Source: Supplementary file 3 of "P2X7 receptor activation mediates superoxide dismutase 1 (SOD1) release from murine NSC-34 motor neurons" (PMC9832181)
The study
The authors use murine NSC-34 motor neuron-like cells (a neuroblastoma × spinal cord hybrid line), transiently transfected with the ALS-linked mutant SOD1 G93A fused to EGFP, to study the effects of extracellular ATP and of the ATP-gated receptor P2X7 on these cells.

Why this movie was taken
It belongs to the real-time confocal imaging of transfected cells at 37 °C, 72 h after transfection. Cells with fluorescent aggregates were chosen for imaging, then incubated without or with 5 mM ATP for 20 min. The file has no descriptive caption; it is most probably an ATP-treated field, but this and the exact moment of ATP addition are not stated. Single panel: bright-field (grey) overlaid with EGFP (green, SOD1 G93A-EGFP). Only some cells are transfected, so grey cells without green serve as non-expressing neighbours. One image every 30 s; the printed clock runs from 2:00:36 to 2:20:06 PM (19.5 min). Scale bar 25 µm.

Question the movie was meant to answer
Do cell shape, the cell surface and the distribution of SOD1 G93A-EGFP change over the 20 min, and if so when and in which cells?

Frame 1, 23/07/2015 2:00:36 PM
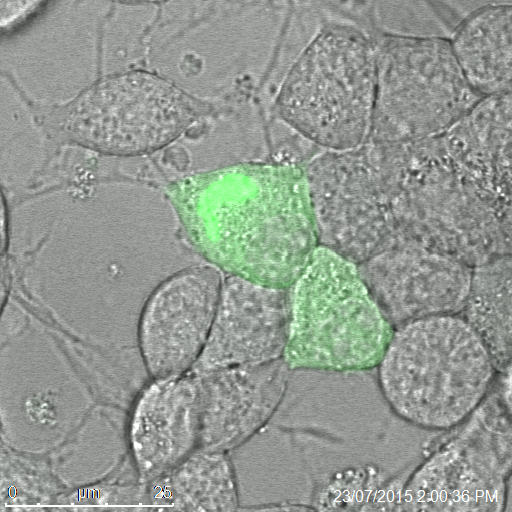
These NSC-34 cells are motor neuron-like, and two of them express the ALS mutant SOD1 G93A-EGFP. SOD1 is normally a soluble, stable dimer; the G93A mutation favours misfolding. In other NSC-34 cells, a different mutant, SOD1 A4V, is gathered with the help of microtubules into cytoplasmic inclusions of the JUNQ type, a quality-control compartment (PMC4544019). The upper expressing cell may hold something similar: a large curved deposit with a small separate piece at one end, on the far side of the cytoplasm from the paler rounded nucleus, while soluble SOD1 fills the rest of the cell. Its partner holds only diffuse protein, so expression alone has not produced a comparable deposit.

The experiment asks what extracellular ATP does to such cells. P2X7 needs near-millimolar ATP; once open, it lets Na⁺ and Ca²⁺ in and K⁺ out. P2X7 agonist makes HEK cells carrying the receptor bleb, yet human microglia with working P2X7 do not (PMC6247771), so the outcome depends on cell type. Non-expressing neighbours will help show whether any response depends on the mutant protein.

At this point the cells look intact: both expressing cells keep angular, adherent outlines, most neighbours press together along smooth borders, and thin processes cross the open substrate. No obvious blebs protrude from the expressing cells. One neighbour is already round, perhaps mitotic or weakly attached, so roundness alone cannot be read as an ATP effect.

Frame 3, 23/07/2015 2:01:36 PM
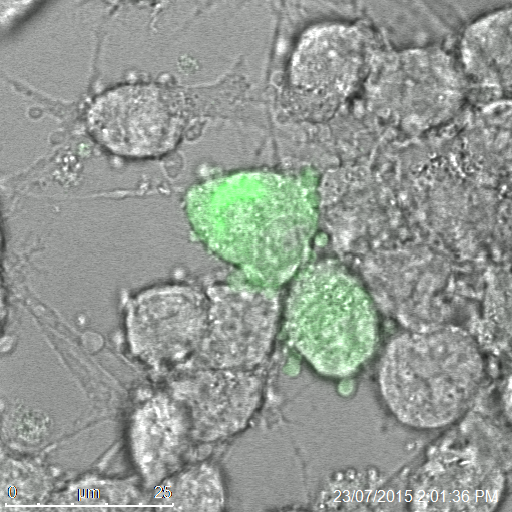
The whole field has begun to contract and bleb within a minute. Contraction comes first: by 2:01:06 the spindle-shaped neighbour has drawn in one tapered end and the lower expressing cell is losing its corners. By 2:01:36 both expressing cells have shrunk their footprint by about a fifth and bear blebs filled with SOD1 G93A-EGFP, so soluble cytosol flows into them. The soluble signal inside the bodies falls by only about 5%, which argues against gross membrane rupture.

Non-expressing neighbours contract and bleb too, so the mutant protein is not required. The already round cell stays comparatively smooth.

This order suggests that actomyosin tension raises internal pressure until membrane detaches from the cortex. ATP opening P2X7, with Ca²⁺ entry and Rho/ROCK-driven myosin activity, would fit, but ATP timing is unstated, and millimolar ATP can also loosen adhesion by chelating divalent cations.

The main deposit keeps its place and nearly all its peak brightness, while the small piece below it fades. The rounding cell probably tilts that piece out of the focal plane; dissolution cannot be inferred.

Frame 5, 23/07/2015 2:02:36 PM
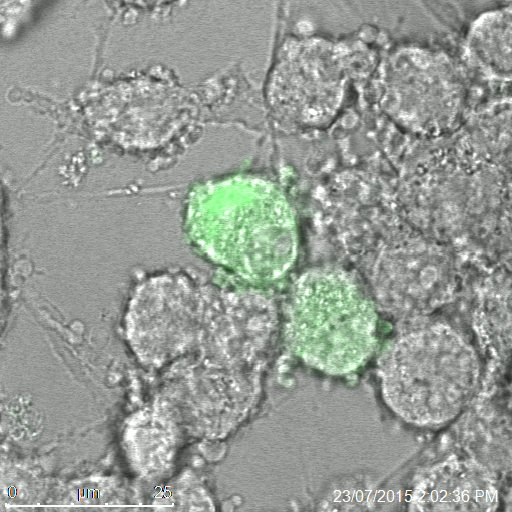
The blebs are now turning over, which points to a working contractile cortex rather than passive swelling. The upper expressing cell is ringed by rounded, SOD1 G93A-EGFP-filled blebs at 2:02:06, but by 2:02:36 those on its top and free flank have shrunk to small knobs or vanished, while a row facing the lower non-expressing cluster fills out. In other blebbing cells, actin reassembles beneath the detached membrane and the cortex pulls it back over about 1–2 min (PMC4632591). Loss within 30 s is at the fast end, so some blebs could have been shed or left the focal plane, but no obvious trail of free EGFP vesicles supports shedding.

Contraction continues: the upper cell draws its side away from the adjoining cell sheet, and clustered non-expressing cells round up and partly separate. One non-expressing cell pushes out a large lobe that is much smaller 30 s later, while the spindle-shaped cell becomes densely studded with blebs, so vigorous blebbing still does not depend on the mutant protein.

The deposit stays inside the cell body while soluble protein enters the blebs, suggesting it is too large or too anchored to follow.

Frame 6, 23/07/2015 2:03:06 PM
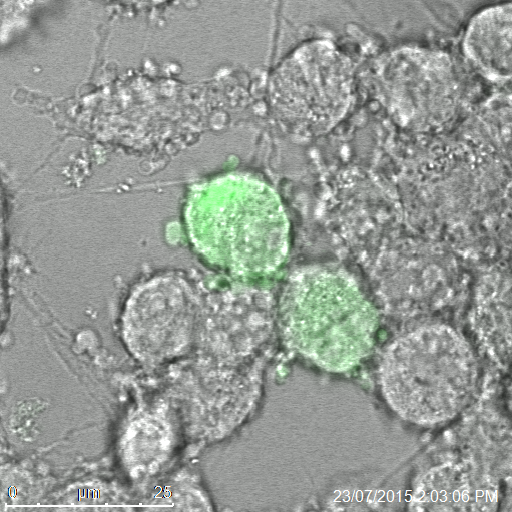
The two expressing cells are still contracting while the sites of blebbing move around their surfaces, as expected if the cortex fails locally and is then repaired. The upper cell loses its remaining corners and becomes nearly round. A round SOD1 G93A-EGFP-filled bleb appears on its previously bare free flank within 30 s, and a small knob on its top enlarges. The fluorescent cluster facing the cell sheet has meanwhile largely gone, probably by retraction, although detachment or a focus shift could look the same. The new bleb sits close against the cell, so it cannot be called shed.

The lower cell changes less, and its side bleb shrinks. Among non-expressing cells, the one beside the spindle-shaped cell rounds up, while the spindle-shaped cell forms larger, clearer blebs along its remaining process.

The deposit keeps its position beneath the upper cell's cortex, and both expressing cell bodies retain EGFP, so there is still no sign of lysis.

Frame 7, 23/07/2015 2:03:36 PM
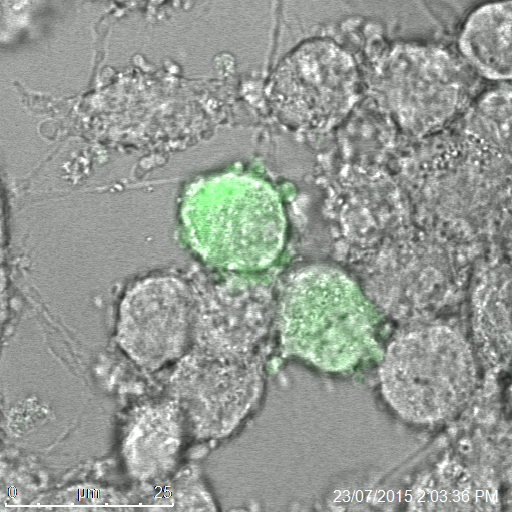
The upper expressing cell is still cycling its blebs, and its free flank now shows nearly a full cycle. The round SOD1 G93A-EGFP-filled bleb that appeared there by 2:03:06 has collapsed to a low bump at the cell edge, with no free fluorescent vesicle beside it. Retraction by a rebuilt actomyosin cortex is the likeliest reading, although shedding out of focus remains possible. Meanwhile, new blebs filled with the protein rise on its top and on the side facing the cell sheet, so weak points in the cortex keep shifting.

The lower expressing cell, quieter before, now bulges broadly toward its round neighbour, its cytosol continuous with the bulges. Its cortex is probably yielding over a wider stretch than in a single round bleb.

Non-expressing cells keep rounding and pulling apart, with clearer boundaries in both clusters, while the spindle-shaped cell raises a knob on its process. The deposit stays beneath the upper cell's cortex, and both cell bodies retain EGFP.

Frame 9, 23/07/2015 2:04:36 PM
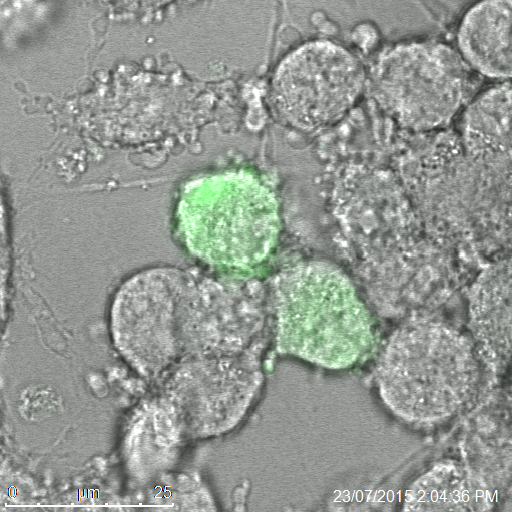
The expressing cells are now retracting more membrane than they push out. The upper cell's bleb facing the cell sheet spreads into a ragged flap by 2:04:06 and is nearly gone 30 s later, while its separate top knobs subside into a low fringe. Its row of blebs facing the lower cluster outlasts these, so that stretch of cortex reseals more slowly or reblebs in place. The lower cell's broad bulges toward its round neighbour flatten, which favours a reversible local yielding of the cortex, probably repaired by actin and pulled in by myosin. The soluble SOD1 G93A-EGFP signal is now about 7% below its start in the upper cell and 14% below in the lower one; geometry, slight dilution by swelling or some leak could each explain this, but not gross lysis.

Non-expressing cells do not calm down in step. The spindle-shaped cell raises a clear bleb that lasts about one frame, and a bright lobe extends where it meets the next cell. The upper round pair becomes smoother-edged but carries balloon-like blebs, one persisting between them. In the lower cluster, a cleft closes as the cells press together.

The deposit keeps its place but blurs and dims. The soluble signal does not rise to match, so the deposit is more likely leaving focus than dissolving.

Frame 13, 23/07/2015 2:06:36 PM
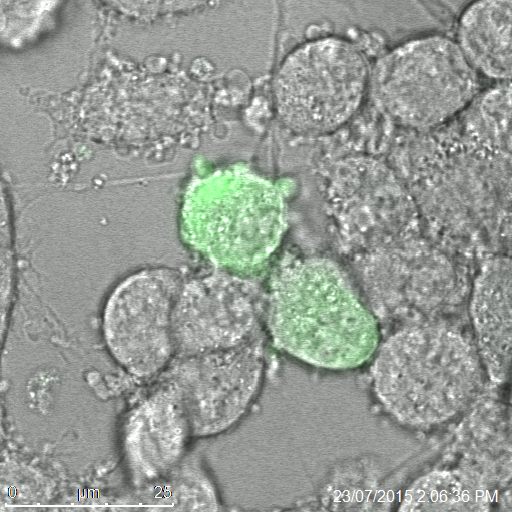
The upper expressing cell is blebbing again, so the lull was only a pause. Now almost round, it pushes out small SOD1 G93A-EGFP-filled blebs: near its top and facing the cell sheet by 2:05:36, on the free flank with a broad cap by 2:06:06, then at both upper shoulders by 2:06:36. Most are gone or reshaped within a frame, so its cortex probably still tears and heals quickly. The older row facing the lower cluster dwindles.

The lower expressing cell instead settles: it loses most blebs, its end near the round neighbour becomes smooth, and its body widens again by about a tenth without regaining its first size. Its side facing the cell sheet straightens and starts to curve inward. Falling tension with partial re-spreading, or slight swelling, could explain the widening. The non-expressing upper pair and lower cluster also become smoother, so cells are leaving the blebbing phase at different times, whether or not they express the mutant. The spindle-shaped cell does not recover its shape; a balloon at its junction persists over several frames, suggesting slower cortex repair there.

The deposit sharpens and brightens by 2:06:06 in the same place, then softens slightly. Such rapid recovery points to a focus shift rather than dissolution. Soluble EGFP holds steady in both cells.

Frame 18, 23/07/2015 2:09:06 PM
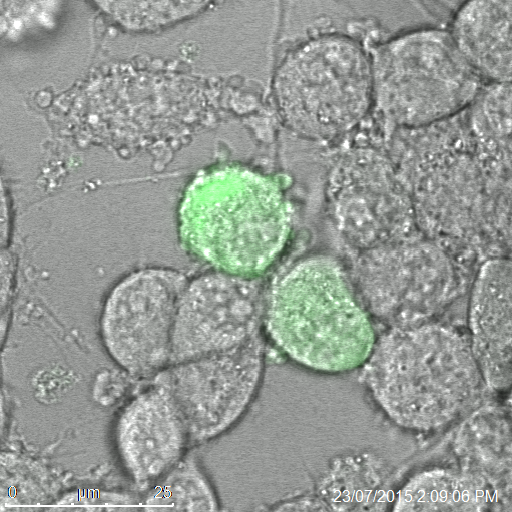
The upper expressing cell has entered a steadier phase in which it stays round while small blebs keep turning over. A finger-like, faintly fluorescent bleb on its top at 2:07:06 is reduced to a low fringe 30 s later. Another rises on the lower free flank by 2:08:06 and is largely gone by 2:08:36, and new ones appear at the upper shoulder and beside the lower expressing cell by 2:09:06. Cortical tension is probably still high enough to detach membrane, but only in small patches. Some blebs look pale, perhaps because they are thin or out of focus.

The lower expressing cell stays mostly smooth, with small knobs at one corner, but its side facing the cell sheet becomes gently indented against a non-expressing neighbour, as if its cortex had become soft enough to yield there.

The spindle-shaped cell's junction balloon stays round through 2:08:06, then collapses into an irregular lobe, so even this slow bleb was not permanent. Smaller blebs still cover the cell. The upper non-expressing pair meets along a broader contact and one partner regains angular corners, suggesting partial relaxation or swelling.

The deposit remains a compact cap, and neither expressing cell shows obvious EGFP loss.

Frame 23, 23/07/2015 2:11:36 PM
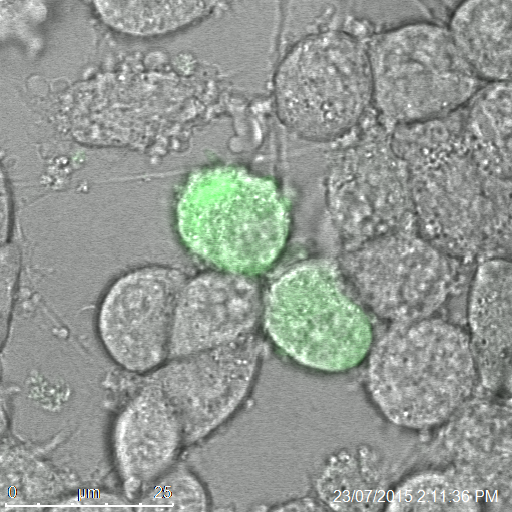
The upper expressing cell keeps cycling small blebs, though by 2:11:36 only low knobs remain along most of its edge. Its shoulder bleb pales at 2:09:36 and is gone 30 s later. Near the lower expressing cell, a narrow-necked bleb at 2:09:36 becomes an SOD1 G93A-EGFP-filled body with no visible neck at 2:10:06, then dims and shrinks; retraction is likely, but brief detachment or a neck out of focus is possible. A bright grain lingers beside the shoulder, but lacks clear EGFP and cannot be called a shed bleb. The pale finger on top lasts the whole interval, so it is probably a more stable protrusion or membrane tether rather than an ordinary bleb.

The lower expressing cell loses its corner knobs, while the indentation where a non-expressing neighbour presses against it deepens until about 2:11:06.

The spindle-shaped cell stays the most disturbed: its junction lobe lengthens into a bent tube and large pale blebs form at its far end, suggesting weakly supported membrane. The SOD1 deposit stays beneath the cortex; its slightly softer edge could be focus. Both expressing bodies retain EGFP.

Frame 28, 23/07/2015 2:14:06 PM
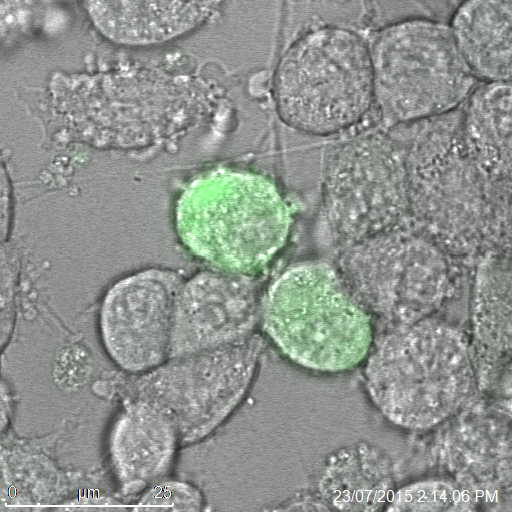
The spindle-shaped, non-expressing cell now loses its bridge to the round neighbour. The junction stays restless first: its bent tube gives way to a round balloon by 2:12:36, then to a long tube that swings away from the bridge. The bridge thins to a slender strand by 2:13:36, and 30 s later a gap separates the blunt cell end from a pale lobe left on the neighbour. Continued contraction probably pulled on a process with a weakened cortex until it broke or let go. The lobe could be a severed fragment or the neighbour's own bleb.

The upper expressing cell stays round and keeps making small SOD1 G93A-EGFP-filled blebs, at the shoulder by 2:13:06, then on the flank facing the cell sheet, so local cortex failure and repair continue. Its pale top finger is largely gone by 2:12:06, so my "more stable protrusion" was probably just a slow bleb. The lower expressing cell remains smooth and indented. The deposit stays beneath the cortex, and neither cell shows clear EGFP loss.

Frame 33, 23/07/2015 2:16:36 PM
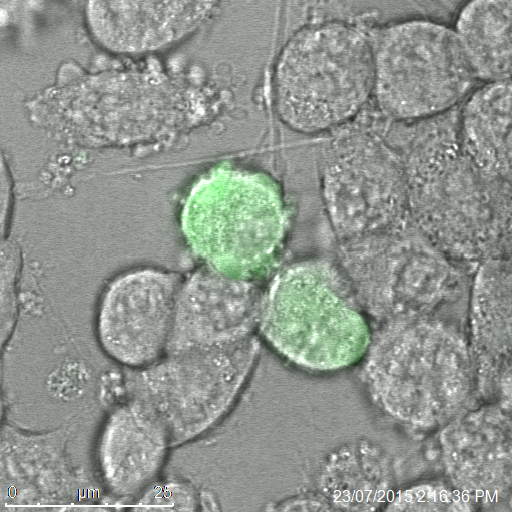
The broken bridge does not reform, and both sides remodel separately. The spindle-shaped, non-expressing cell's blunt end keeps changing shape, while the lobe left on the round neighbour flattens into a narrow strip by 2:15:36. That fits slack membrane being drawn in, but does not show which cell it came from. On the spindle-shaped cell's outer side, another non-expressing cell that had been closing the gap now meets its blebs, in contact by 2:15:36. Re-spreading or pull through a shared process could have brought it there; either way, contacts are being remade while blebbing continues. The spindle-shaped cell also balloons at its opposite end by 2:15:36; a minute later that end is tapered again, so its cortex still recovers locally. Pale rings near the broken end could be shed vesicles or blebs with out-of-focus necks.

The upper expressing cell still blebs from shifting sites: the lower free flank at 2:14:36, then a larger SOD1 G93A-EGFP-filled bleb toward the cell sheet at 2:15:36, gone 30 s later as knobs rise on top. The lower expressing cell stays mostly smooth. The deposit is distinct until 2:16:06, then its peak drops by about 30% in one frame, more likely from focus or cell tilt than dissolution, since soluble EGFP does not rise. Neither cell loses obvious EGFP.

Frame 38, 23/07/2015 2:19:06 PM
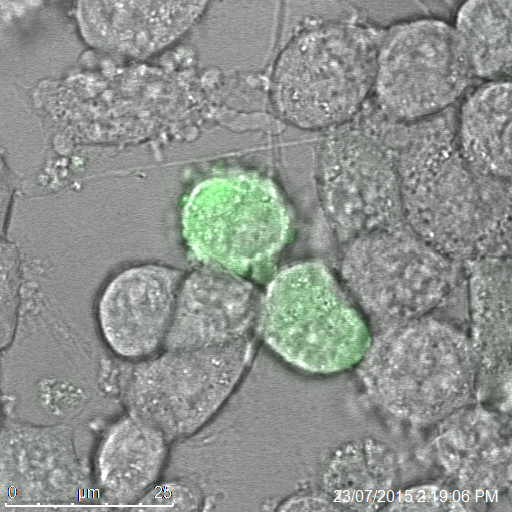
The spindle-shaped, non-expressing cell now spans the gap to its round neighbour again, this time with slack membrane rather than its former process. Its broken end swells into balloons at 2:17:06–2:17:36, then by 2:18:06 sends out a pale, beaded tube that reaches the neighbour's edge by 2:18:36 and stays there. Pressure driving cytosol into membrane poorly backed by cortex would fit such rapid extension better than organised process regrowth, though overlap is not proof of reattachment or fusion. Its outer side stays pressed against the non-expressing cell that had reached it, with blebs still bulging around the contact.

The upper expressing cell still makes short-lived SOD1 G93A-EGFP-filled blebs: the one toward the cell sheet at 2:18:06 subsides within 30 s as another rises on the opposite lower flank, itself largely gone by 2:19:06. A top bleb looks narrow-necked at 2:18:36 and then disappears, so retraction or shedding is possible. The deposit stays in the same place but remains faint and blurred, only slightly clearer by 2:18:36. The soluble signal holds steady, so there is still no sign that it is dissolving into the cytosol. The lower expressing cell stays smooth and indented, and both bodies retain EGFP.

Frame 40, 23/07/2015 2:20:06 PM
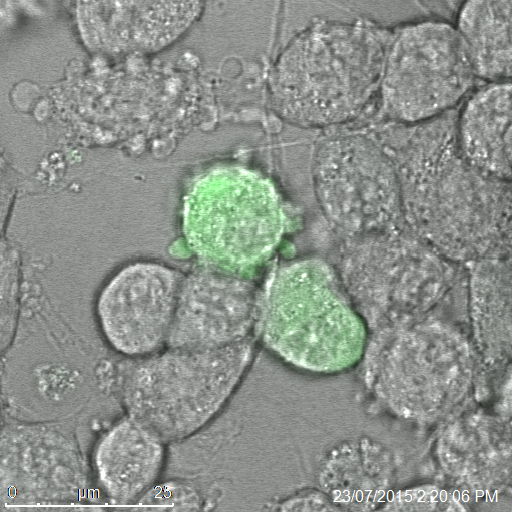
The upper expressing cell is still blebbing as the recording ends, so after nearly 20 min its cortex remains contractile and able to repair itself. A narrow-necked bleb toward the cell sheet at 2:19:36 gives way 30 s later to a ragged bulge, while a SOD1 G93A-EGFP-filled bleb below it shortens and another rises on the opposite flank. No large free fluorescent vesicle appears, so retraction remains likelier than shedding.

The non-expressing spindle-shaped cell still spans the gap with its membrane tube, now thinner and more beaded, and balloons again at its opposite end. A pale ring above the tube could be a shed vesicle or a bleb with its neck out of focus.

The lower expressing cell stays smooth and indented. The deposit keeps its place but is only a faint, blurred cap in this plane. Soluble EGFP is nearly the same as it was after the early contraction, which argues against both continuing leak and dissolution of the deposit into the cytosol. Early contraction thus leads to lasting blebbing in some cells and quieting in others, independent of expression; this movie alone cannot assign that to P2X7.

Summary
NSC-34 cells hold their shape by balancing actomyosin tension, membrane-cortex attachment and adhesion. At 2:00:36 both SOD1 G93A-EGFP-expressing cells are angular and smooth. By 2:01:06 cells contract, and by 2:01:36 blebs cover expressing and non-expressing cells alike; within about 2.5 min both expressing cells lose roughly a quarter of their footprint. Soluble SOD1 G93A-EGFP fills the blebs. Most subside within one or two frames, though a row on the upper cell's side facing the lower cluster persists for several minutes. This suggests local cortex detachment followed by actin-myosin repair, although neither protein is labelled.

From about 2:04:36 the responses diverge. The lower expressing cell and several neighbours become smoother by 2:06:36, without fully regaining their original shapes; the lower cell partly widens and then indents against a neighbour. The upper expressing cell stays round and blebs until 2:20:06. The non-expressing spindle-shaped cell remains most disturbed: its bridge to a neighbour is lost by 2:14:06, another cell meets its outer side by 2:15:36, and a membrane tube spans the gap from 2:18:36.

The large SOD1 deposit stays beneath the upper cell's cortex but dims to less than half its starting peak brightness, with partial recoveries on the way. Soluble EGFP falls by about 7% in the upper cell and 14% in the lower cell by 2:04:36, then stays level, so gross lysis is unlikely.

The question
The movie answers it clearly for shape and surface, and partly for protein distribution. Contraction and blebbing begin between 2:00:36 and 2:01:36 in both expressing cells and most neighbours, so neither expression nor a deposit is required. Frames 2:03:06, 2:06:36 and 2:20:06 show continued blebbing in the upper expressing cell, while its partner is largely smooth by 2:14:06. Soluble SOD1 G93A-EGFP enters blebs, but the deposit stays in the cell body. Its dimming is more likely focus or tilt than dissolution, because it recovers between 2:04:36 and 2:06:06 and the soluble signal does not rise, but one focal plane cannot settle its size. Shedding is not established; a few very faint SOD1 G93A-EGFP specks outside the lower cell's corner late on could be fragments or knobs with necks out of focus. The small early loss of soluble signal could be geometry, dilution or limited release. Without a stated ATP time, an untreated control or a P2X7 blocker, the cause remains open.

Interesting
1. The deposit-bearing cell keeps blebbing while its expressing partner quiets. The deposit might impair cortex recovery, but prolonged blebbing in the non-expressing spindle-shaped cell weakens this idea. Confidence is low, with one cell of each kind. Bleb rates could be compared across many cells with and without deposits, including wild-type SOD1-EGFP.

2. The initially round cell stays comparatively smooth during the early burst. It might have a stiff mitotic cortex, little P2X7 or few adhesions to lose. The difference is fairly clear, but its cause is unknown. DNA and F-actin labels, P2X7 staining and calcium imaging would separate these.

3. The spindle-shaped cell loses its bridge, then extends a tube across the gap within about a minute. Pressure-driven membrane extension seems more likely than organised regrowth; confidence is moderate, and contact is uncertain. Membrane, actin and tubulin labels in 3D, with myosin inhibition, would test this, and photobleaching a cytosolic dye would test continuity.

